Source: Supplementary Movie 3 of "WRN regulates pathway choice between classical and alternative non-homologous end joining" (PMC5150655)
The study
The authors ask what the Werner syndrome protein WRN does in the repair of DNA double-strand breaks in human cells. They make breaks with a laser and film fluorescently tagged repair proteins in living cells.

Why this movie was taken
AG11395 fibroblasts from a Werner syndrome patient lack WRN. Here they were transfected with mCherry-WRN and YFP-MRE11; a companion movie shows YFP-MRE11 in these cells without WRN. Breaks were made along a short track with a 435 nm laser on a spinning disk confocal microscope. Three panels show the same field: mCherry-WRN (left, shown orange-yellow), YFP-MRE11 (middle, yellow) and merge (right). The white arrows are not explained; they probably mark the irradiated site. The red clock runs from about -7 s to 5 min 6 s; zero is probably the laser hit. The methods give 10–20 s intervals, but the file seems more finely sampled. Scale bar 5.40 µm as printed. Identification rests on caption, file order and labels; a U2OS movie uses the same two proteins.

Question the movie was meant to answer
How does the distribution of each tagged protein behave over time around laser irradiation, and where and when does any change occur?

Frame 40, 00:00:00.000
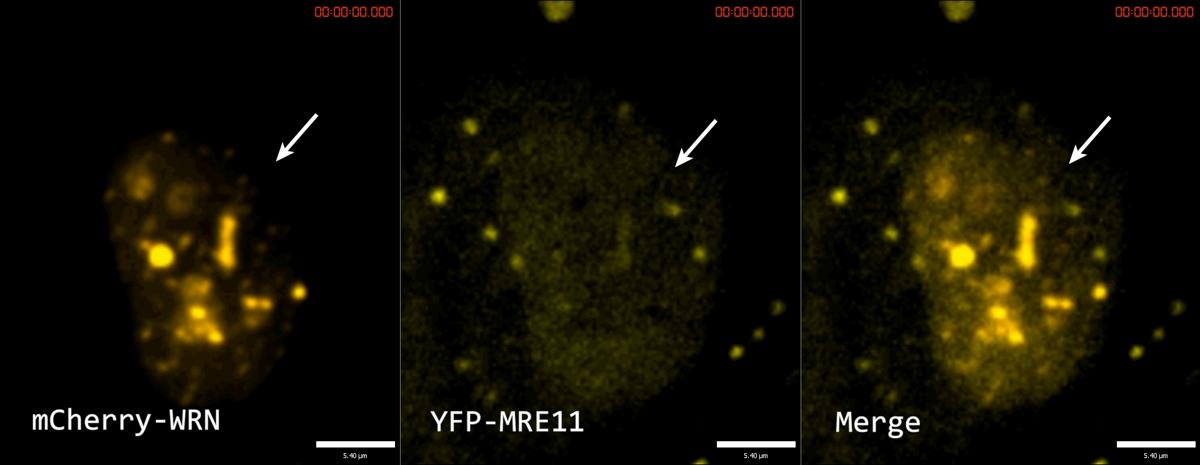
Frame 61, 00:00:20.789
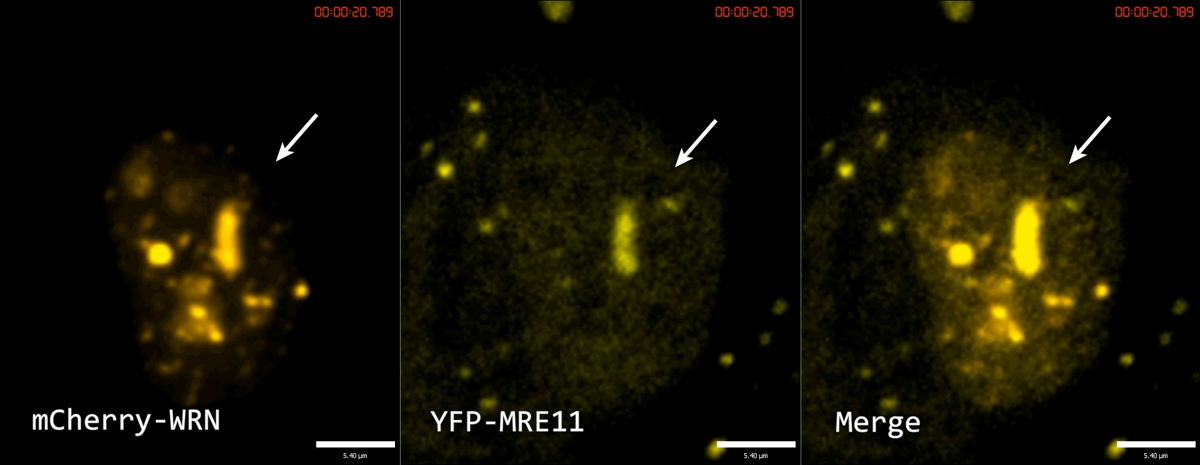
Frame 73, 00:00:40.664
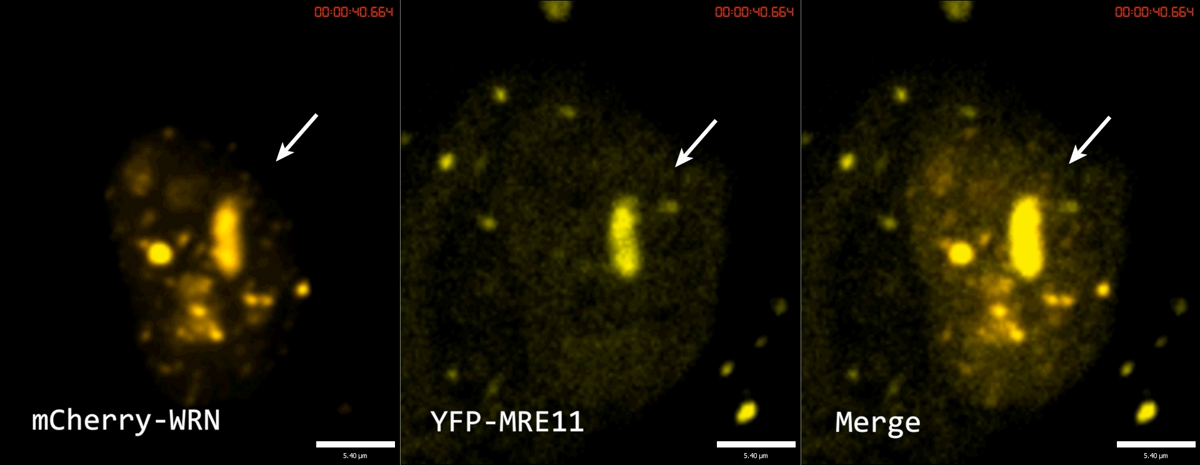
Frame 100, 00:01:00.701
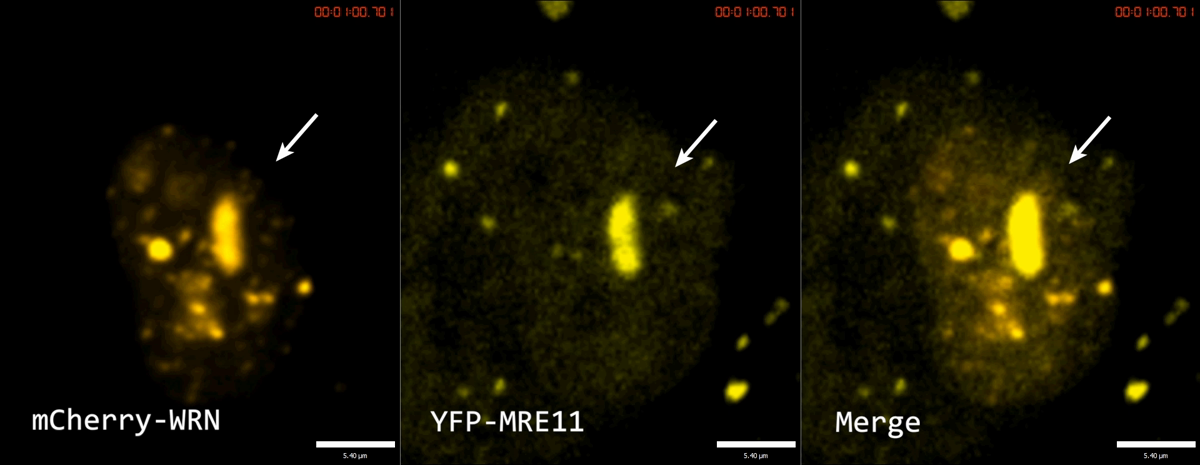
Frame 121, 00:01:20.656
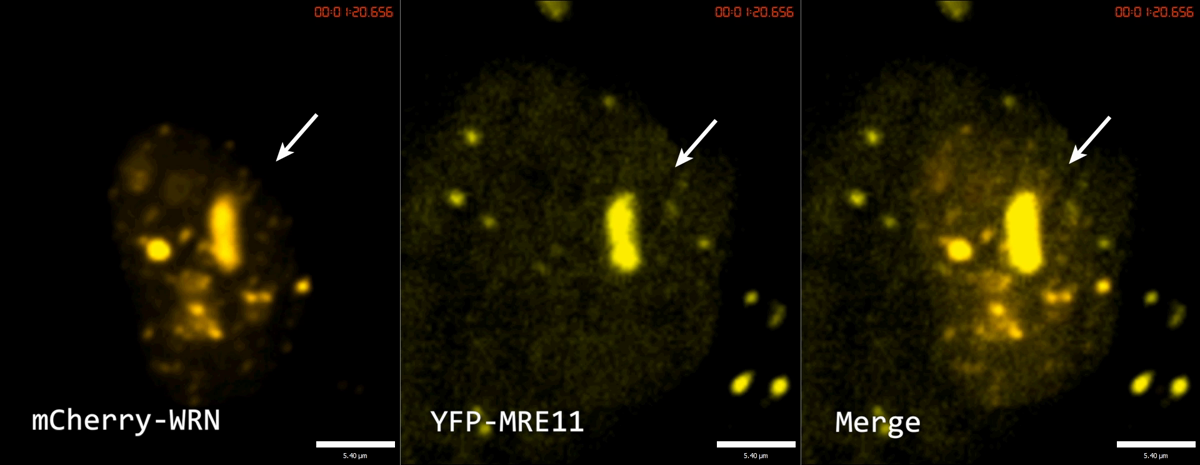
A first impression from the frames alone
WRN stores respond unequally to damage: the central cluster drains while other equally bright foci hold. The frames show the central WRN cluster fading from the first post-hit image. It loses about a third by 61 s and about 70% by 306 s, while the largest focus loses only about a third and the nuclear-edge focus stays bright. Total nuclear WRN held over the first minute after the drop at the hit, so bleaching alone explains the early fading poorly. From other work, WRN leaves nucleoli after damage. Here at least two kinds of WRN body seem to coexist, one exchangeable on a scale of seconds to a minute and one nearly inert. Inference: the exchangeable bodies help feed the lesions, and the inert ones may be aggregates or a different nuclear body. Distance from the track does not obviously decide which bodies drain. Focus change and tilt weaken the late part of the claim.

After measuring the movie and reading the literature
Some WRN stores fade more after laser damage
In the one cell filmed here, stored pools of the DNA repair protein WRN fade by very different amounts in the minutes after a laser cuts the DNA, but they do not fall into two clear kinds, and clipping of the display, cell movement and bleaching leave the cause open.

The tests this claim most needs (unirradiated AG11395 nuclei, z-stacks, FRAP, body markers) do not exist in these files, so cause and identity stay untested.

What is seen is unequal fading in one Werner fibroblast nucleus. Three of three central-cluster peaks fall to 0.84-0.91 by 61 s and 0.34-0.51 by 306 s, while the nuclear-edge focus is at 0.90 and 0.71. The comparison with the largest focus fails: its core is clipped in every image, its saturated area shrinks by a quarter in the first minute, and an area extrapolation gives 0.78 then 0.63. A compact pair fades like the cluster, some small spots brighten up to 2.2-fold, and 33 spots form one continuous range. Two classes of store are not shown.

The late part is confounded. The cell spreads from 53% to 85% of the view, the nucleus moves and shears, and nucleoplasm regains its brightness. No simple tilt explains the pattern, but a complex focus change could.

Movie 1 offers the only unhit comparison. At about 71 s, 7 of 7 off-track nucleoli in two hit U2OS nuclei are at 0.67-0.91, against 0.97 for an unhit WRN-bright body in the same field; the hit nuclei barely move or defocus. The nucleus whose track holds more of its WRN loses more, but that is two nuclei. Evidence against: by 5 min the unhit body is at 0.73, level with all four nucleoli of the top nucleus; only the bottom nucleus (0.44-0.50) remains lower. The unhit body lies at the image edge, moves inward and may not be a nucleolus. One nucleolus showed no loss of background-subtracted contrast at 71 s. In Movie 5 the nucleolus dips, recovers to 0.96 and ends at 0.77, while a compact focus ends at 0.87-0.94.

The likeliest reading is exchange with a soluble pool that the laser bleached and the track traps, mixed with imaging bleach and focus change. The movies cannot tell net drainage from replacement by bleached molecules, and do not show WRN from any body reaching the track. AG11395 is reported to contain nuclear aggregates with large T antigen, a possible but untested identity for stable bodies.

The paper's Figures 3b and 4e-g and Supplementary Figure 3 plot track signal only; the stills in Supplementary Figure 3 show the fading, and no comment was found in the passages read. WRN exit from nucleoli after damage is known (PMC6624289). What is left is a fast, local, small-sample instance of it.

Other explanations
1) Focus and shape change alone: 35% for the first minute, about 70% as the main cause after 2 min. For: spreading, nucleoplasm brightening, foci gaining up to 2.2-fold as others fade. Against: spread is small by 61 s; no plane or quadratic fits (R2 0.002 and 0.11), which excludes only simple tilt; Movie 1 nucleoli fade in nearly still nuclei.
2) Imaging bleaching alone: about 10% early; sizeable late. For: the unhit body in Movie 1 ends at 0.73, equal to the top hit nucleus. Against: it is 0.97 at 71 s when 7 of 7 hit nucleoli are at 0.67-0.91; an extranuclear spot in Movie 5 rises to 1.12 and a blob in Movie 1 stays at 0.93, though both drift and are poor controls. The unhit body touches the image edge, moves inward and is not proven to be a nucleolus, so it can hide early bleaching.
3) Laser bleaching of the soluble pool followed by exchange, with no net WRN leaving the bodies: not separable from drainage. For: nucleoplasm drops about 30% in the first post-hit image. Complication: dim nucleoplasm beside the unhit body also read 0.80 by 11 s in one box, but 1.03 in another mask, so the drop may not be wholly hit-specific.
4) Clipping makes the largest focus look inert: seen; does not explain the edge focus.

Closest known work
NEAREST: PMC6624289 (opened by passages). WRN leaves nucleoli after H2O2, CEES or CPT in HeLa, PARP1-dependent except for CPT. Same direction; differs in fixed cells and whole-cell chemicals. LEFT AS NEW: only the within-minutes, store-by-store fading after a local laser hit, seen in 2 U2OS nuclei against 1 unhit body, and ambiguously in 2 AG11395 nuclei.
PMC3927811 (opened by passages): nucleolar EGFP-WRN in HeLa recruited to 435 nm tracks, plateau in 30 s; AG11395 used for return to nucleoli after etoposide. Off-track stores not quantified in passages read.
PMC8590104 (opened by passages): mCherry-WRN on laser tracks in U2OS; CDK2 inhibition moves WRN out of nucleoli to puncta before the laser.
PMC3321466 (opened by passages): AG11395 lacks APBs and has nuclear aggregates with SV40 large T antigen; a candidate for stable bodies, untested here.
PMC7801386 (abstract opening only): HERC2 controls nucleolar WRN.

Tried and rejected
Gaussian fits to clipped foci were unstable and discarded. Two trackers jumped (nucl1, cenBL), as did some small-spot trackers in Movies 1 and 5. The late 'contrast' of the unhit neighbour (0.23) is invalid because it moves into its own background mask; top-pixel means were used, and these include nucleoplasm. MRE11 signal at WRN bodies was too affected by panel offset, vesicles and possible bleed-through to give identity; central-cluster bodies were not clearly MRE11-poor, so calling them nucleoli is unsupported. Plane, quadratic, distance and neighbour tests found no pattern and have little power. Two classes by compactness: rejected, because the compact pair fades.

